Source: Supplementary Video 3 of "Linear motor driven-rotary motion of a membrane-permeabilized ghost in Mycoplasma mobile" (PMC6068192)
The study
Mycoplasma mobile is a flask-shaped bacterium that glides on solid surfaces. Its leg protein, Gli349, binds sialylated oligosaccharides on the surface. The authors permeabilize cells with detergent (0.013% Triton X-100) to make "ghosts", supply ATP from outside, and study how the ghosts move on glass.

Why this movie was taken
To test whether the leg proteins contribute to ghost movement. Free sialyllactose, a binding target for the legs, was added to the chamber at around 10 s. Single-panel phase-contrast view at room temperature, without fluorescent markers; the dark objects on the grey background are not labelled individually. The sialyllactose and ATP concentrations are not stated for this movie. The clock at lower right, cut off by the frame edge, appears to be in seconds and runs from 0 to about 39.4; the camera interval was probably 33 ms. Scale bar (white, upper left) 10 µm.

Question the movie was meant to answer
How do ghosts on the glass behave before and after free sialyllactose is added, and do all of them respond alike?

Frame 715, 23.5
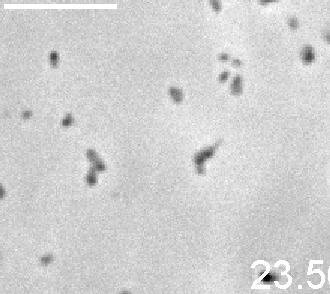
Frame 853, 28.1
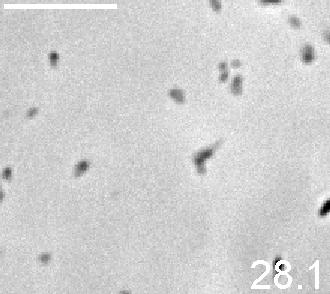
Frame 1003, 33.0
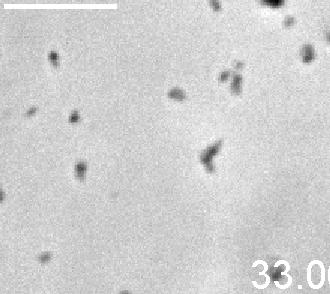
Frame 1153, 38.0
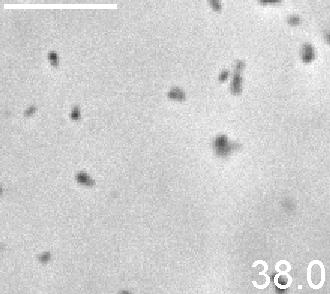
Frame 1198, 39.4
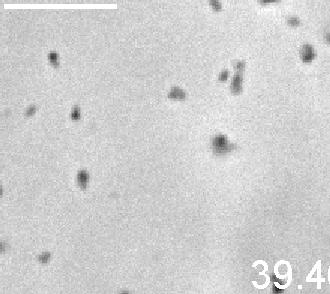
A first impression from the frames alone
Several separate bodies change state within about 1-2 s, roughly 22 s after the expected addition. Seen and recorded in the notes: the small ghost slows from about 31 s and stops by 32 s, the rod stalls at 31.7 s and detaches at 31.9 s, the V-shaped body shifts at 32.1 s, a cluster member turns at 32.6 s, and a very dark body loses contrast between frames 958 and 992. These bodies are many micrometres apart and most had been steady for seconds. Inference: a shared trigger, such as a sharp rise in local sialyllactose or a flow pulse, may have crossed the field. This would mean the nominal 10 s addition is not the dose time at the cells. The upper rotor keeps turning through it, which argues against a total block.

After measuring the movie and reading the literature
Late burst of stops is probably coincidence
Several bacterial ghosts do stop, let go or shift within about a second and a half some 21 s after the sugar is added, but similar changes are scattered over the second half of the movie, liquid exchange is already under way at about 11 s, and the cluster is not clearly tighter than chance.

What would settle the cause, a buffer-only control and a tracer for the sugar, does not exist in this paper's movies. The claim of a shared trigger is therefore untested in cause; what I could test is whether the events are real, unusually clustered, and accompanied by a flow change.

All 5 of 5 reported events are there. A small ghost goes from 1.4-3.6 um/s to rest at 31.5-31.9 s. A rod gliding at 4.9 um/s meets a stationary ghost and is loose at 31.94 s. A V-shaped body shifts from 31.7 s, and a cluster member moves at 32.3-32.6 s. The dark body's fading is a shift onto the ghost beside it, partly under the clock. Focus, drift and brightness are steady.

Only 2 of these bodies actually stop or detach in the window. Others do so elsewhere: a rotor gone by 15 s, a jittering body frozen at 21.6 s, a glider settled after 25 s, and a rotor that turns normally through the window and stops at about 37 s. The cluster member had jumped three times before, once before any sugar.

The clustering test came out unclear to negative. My first list had 14 bodies and was padded by passing debris, against the claim. Cleaned lists of 10-12 bodies put 4-5 in the window, with p = 0.11-0.55 for the 2-s maximum. In the claim's favour, the 1-s peak does fall here, p = 0.08-0.34, and a narrow list gave 0.05, or 0.002 with a window chosen in advance, which it was not. With so few bodies a weak local trigger would be missed. The test does detect field-wide disturbances (up to 42 of 71 bodies in movie 4, one during defocus).

Down-field streaks are absent before 10 s and present from 11.2 s, so fluid exchange starts near the stated time, though sugar at the glass was not seen. One tracer inside the window moves at 48 um/s, as before and after, and fixed bodies do not shift together, which speaks against a flow pulse.

The simplest reading is separate, staggered loss of leg binding with a local collision helping the rod; this is inference. The source paper (Fig. 3) reports the sugar's effect without per-ghost times, and progressive detachment in a sialylated competitor is known in intact cells (PMC4937208). What is left is minor: 2 gliders in this one movie stopped without detaching.

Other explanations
(a) Late sharp rise of sialyllactose across the field (about 7%). For: two gliders stop or detach nearly together, V-body shifts at the same moment. Against: earlier arrests at about 15-25 s, 1 rotor unaffected for another 4-5 s, fluid exchange visible since 11.2 s, clustering not established. Flow does not measure sugar at the glass, so delayed local dosing is not excluded.
(b) Flow pulse at 31-33 s (about 4%). For: rod is swept down-field. Against: one tracer at 48 um/s inside the window, same speed before and after, no joint displacement of fixed bodies. The per-second texture correlation was too weak to help (z 1.6-1.9).
(c) Local contact (about 35% as contributor to the rod and cluster events, compatible with the main reading): rod touches a ghost just before detaching; cluster turn ends in contact. Contact seen, cause untested.
(d) Imaging artefact (under 3%): no focus, brightness or shift jump.

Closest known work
Nearest: PMC6068192 (opened; source paper), same movie and same sugar-induced stopping or detachment, without per-ghost timing. Next: PMC4937208 (opened, passages): with a sialylated compound (GSC-28, 0.02 mM) the number of detached M. mobile cells increases with time; no binding in 1 mM free sialyllactose; intact cells and optical trap. PMC9282661 (opened, passages): gliding mycoplasmas under flow stall, are dragged or detach; 0.5-15 mm/s, far faster than about 50 um/s here. PMC6935860 (opened, passages): 5 mM free sialyllactose blocks binding of gliding heads. The 2014 PNAS ghost-step paper was not found by search and not read. Left as new: only per-ghost times in one movie, including 2 gliders that stop without detaching; no new mechanism.

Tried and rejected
First event list: kept for the record but replaced, since passing debris (about 34 s) and a passing ghost counted as events of fixed bodies. Texture correlation for flow: too noisy, and biased by gliders before 10 s. Long automatic track of the small ghost swapped onto a fixed body at about 26 s; short tracks used. Centre ROI excluded because gliders cross it. Angle tracking of the body at (43,262) gave no steady rotation; its position spread was used. Streak scores in seconds with moving dark cells or many streaks (0-4, 35 s) are also high in the reverse direction, so not used there. Movie 4 bursts are not taken as antibody action, because one coincides with defocus.

